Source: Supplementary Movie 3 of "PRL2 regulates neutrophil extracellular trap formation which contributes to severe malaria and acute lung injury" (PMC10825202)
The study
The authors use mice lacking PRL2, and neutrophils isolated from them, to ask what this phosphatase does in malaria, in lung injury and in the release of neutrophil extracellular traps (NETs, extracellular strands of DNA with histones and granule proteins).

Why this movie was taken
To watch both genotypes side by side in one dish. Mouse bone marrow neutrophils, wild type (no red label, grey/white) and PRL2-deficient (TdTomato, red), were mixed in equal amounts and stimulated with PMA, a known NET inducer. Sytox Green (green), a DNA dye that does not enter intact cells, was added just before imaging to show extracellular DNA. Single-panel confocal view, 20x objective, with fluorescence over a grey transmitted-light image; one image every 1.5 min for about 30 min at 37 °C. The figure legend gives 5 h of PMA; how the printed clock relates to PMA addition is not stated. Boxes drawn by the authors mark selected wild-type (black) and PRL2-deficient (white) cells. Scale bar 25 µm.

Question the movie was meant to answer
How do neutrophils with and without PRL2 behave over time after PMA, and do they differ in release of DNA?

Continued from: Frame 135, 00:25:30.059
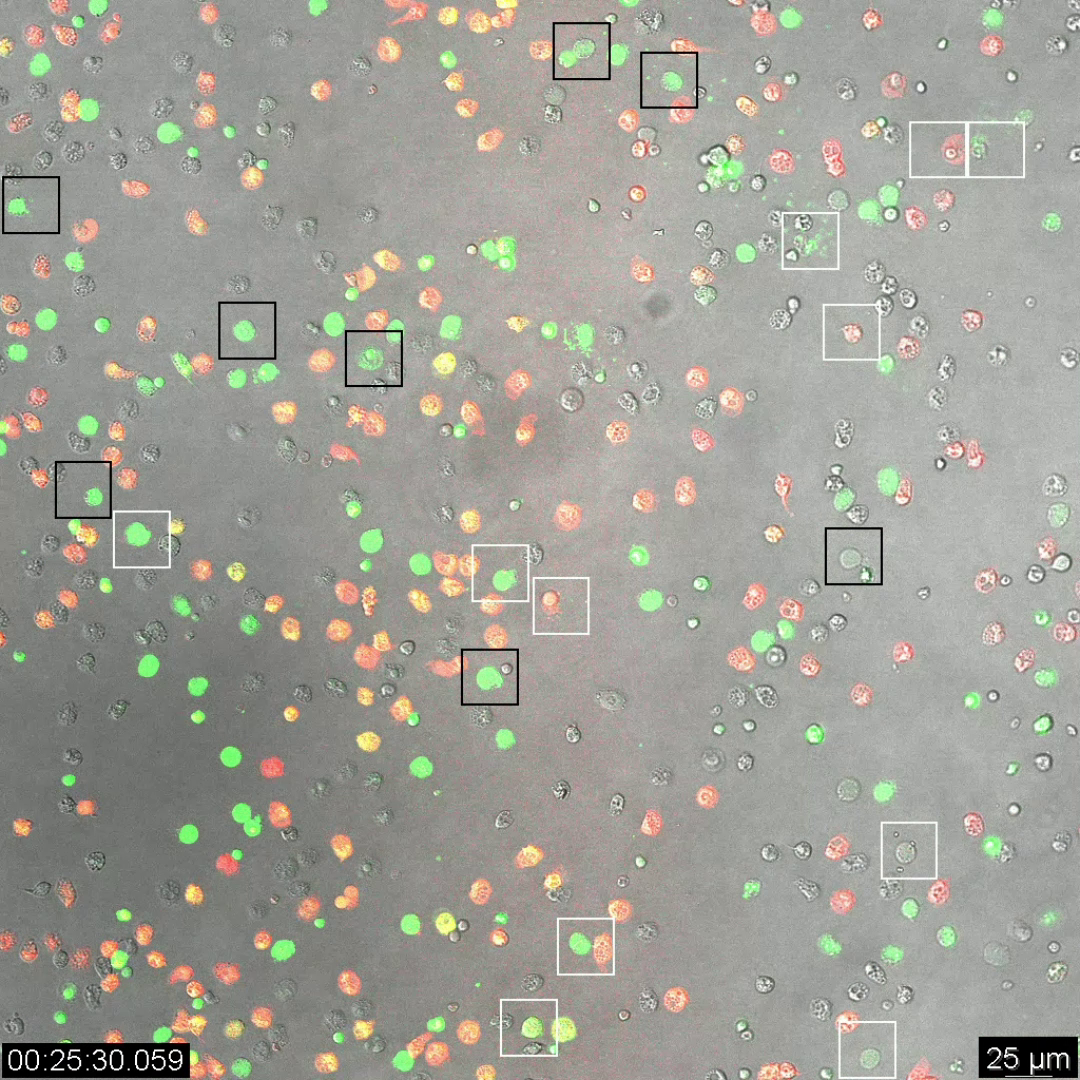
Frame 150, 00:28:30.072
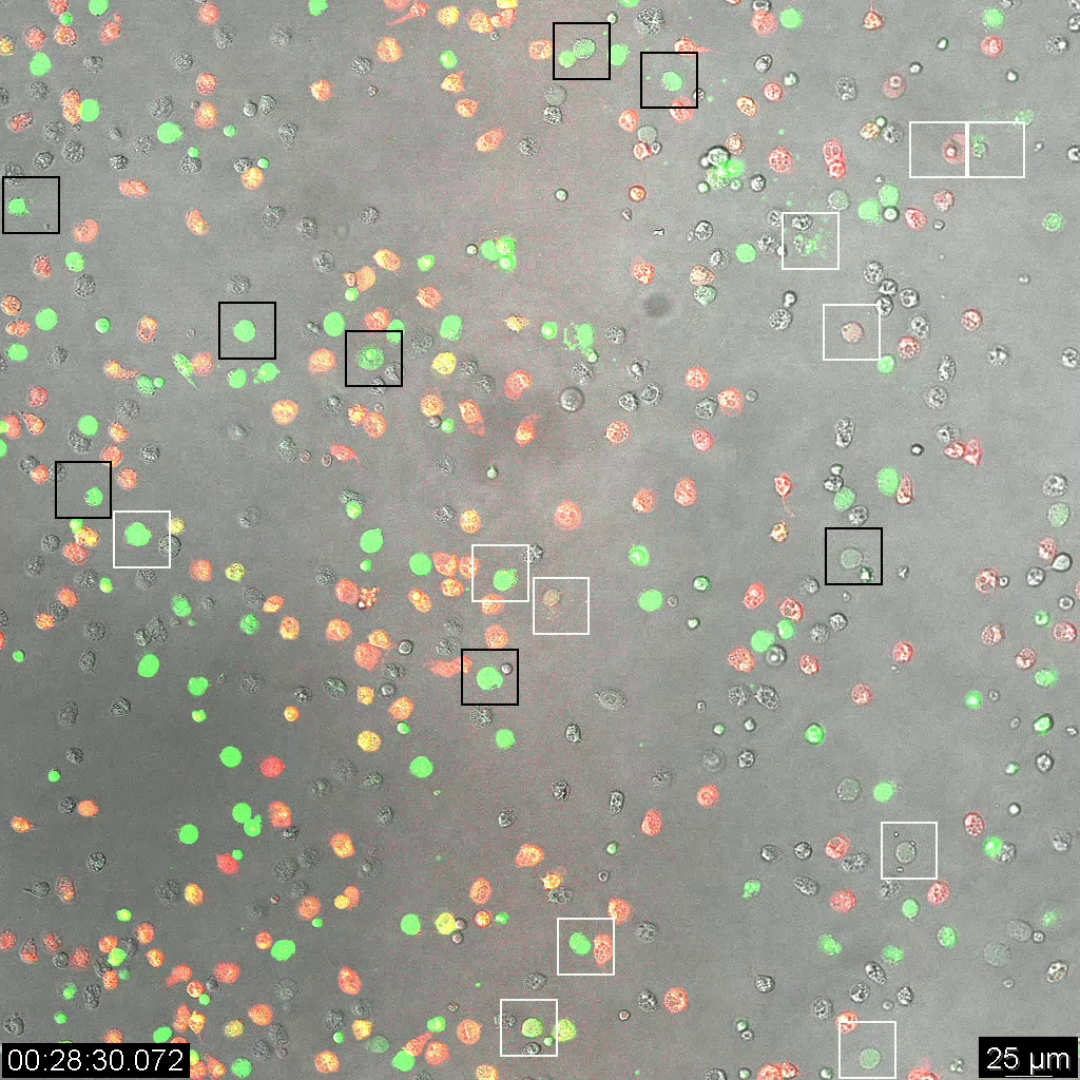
The last wild-type holdout is leaking. The long-smooth cell right of centre keeps a dim Sytox signal that has now lasted several intervals, about three times its earlier level, while unstained neighbours show no such rise. Dye entry is still slight and the body stays rounded.

Two more PRL2-deficient neutrophils seem to be nearing or crossing membrane failure. The boxed mutant just beside the centre line, whose core had been swelling, keeps most of its marker for the first 1.5 min, then drops to a dim body with at most a faint Sytox tint. Soluble protein probably escaped through a breach before much dye bound its chromatin. The boxed mutant below the ruptured one, toward the upper right, becomes paler, rounder and more even without clear Sytox; intact TdTomato cells nearby hold their signal, so early leakage or swelling is more likely than focus.

The broadened mutant in the upper-right pair keeps much of its TdTomato and still excludes dye. The mutant at the bottom edge and the wild-type cell above and left of centre gain more Sytox. No new DNA cloud appears in boxed cells of either genotype, so these late failures remain compact so far.

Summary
In neutrophils generally, PMA drives protein kinase C and NADPH oxidase activity that helps loosen chromatin before membranes fail. Here both genotypes start at mixed stages, and most cells stay intact: of about 150 TdTomato-positive objects followed, fewer than ten lose most of their marker. Several boxed cells first become smooth, probably as nucleus and granules break down, then admit Sytox. A PRL2-deficient cell leaks from 1.5 min and a wild-type cell clearly by 4.5 min; both fill with signal but stay compact. At 7.5 min another mutant ruptures within one interval, losing TdTomato and scattering Sytox-positive specks; a denser cluster then persists beside its remnant. A second mutant loses TdTomato at 9 min and has DNA beside its body from 10.5 min. Two wild-type cells show specks outside (7.5 and 10.5 min), though most of their DNA stays with the body. From 12 min more wild-type and mutant cells leak at different speeds, mostly staying compact, and the Sytox-positive area across the field grows by about half in all. The last boxed wild-type cell begins to leak at about 25.5 min. Other mutants keep changing shape, probably with a working cytoskeleton.

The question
The movie answers partly. Both genotypes can become smooth, leak and show some Sytox-positive material outside the body, so PRL2 is not required for these steps. The two clearest releases are both mutant cells (7.5 and 10.5 min), which agrees in direction with the authors' reading of more NETs without PRL2, and with greater oxidant production by stimulated PRL2-deficient neutrophils (PMC6244668). It is not proof, because slow, compact permeabilisation also occurs in both genotypes. By 28.5 min all eight boxed wild-type cells have admitted Sytox, one only faintly; the boxed mutants range from bright to unstained. The authors chose the cells, starting stages differ, mutants that lose TdTomato can pass for wild type, and fluorescence is weaker on one side of the field, where many boxed mutants lie. No difference in frequency, speed or form of DNA release can be concluded. Sytox alone also does not identify NETs.

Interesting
First, mutants differ in order. Some lose TdTomato before staining clearly (upper-right pair at 9 min, bottom cell at 21–22.5 min), beyond the general dimming on that side; others stain first and lose it gradually (left cell from 1.5 min, cell left of the centre line at 10.5–13.5 min). Sytox is far smaller than TdTomato, so pore size alone cannot explain early marker loss; chromatin access may be limiting, or TdTomato may be degraded first. The order is fairly certain, the cause is not. Faster imaging with a cytosolic dye in both genotypes, plus detergent controls, would test it.

Second, two wild-type cells stain locally before they stain throughout: a lobed cell from 12 to 18 min and the core of a flattened cell at 21–22.5 min. In human neutrophils given PMA, chromatin fills the cell before the plasma membrane ruptures (PMC6138659). Here the membrane may have leaked before chromatin had spread. Confidence is moderate; live chromatin, lamin and membrane markers would test the order.

Third, waiting time varies greatly: one wild-type cell stays smooth for about 24 min, then broadens and leaks only slightly, while another leaks within about 3 min. Membrane strength, cell size or time since chromatin swelling could set the delay; this is a guess. Following single cells from PMA addition would distinguish these.

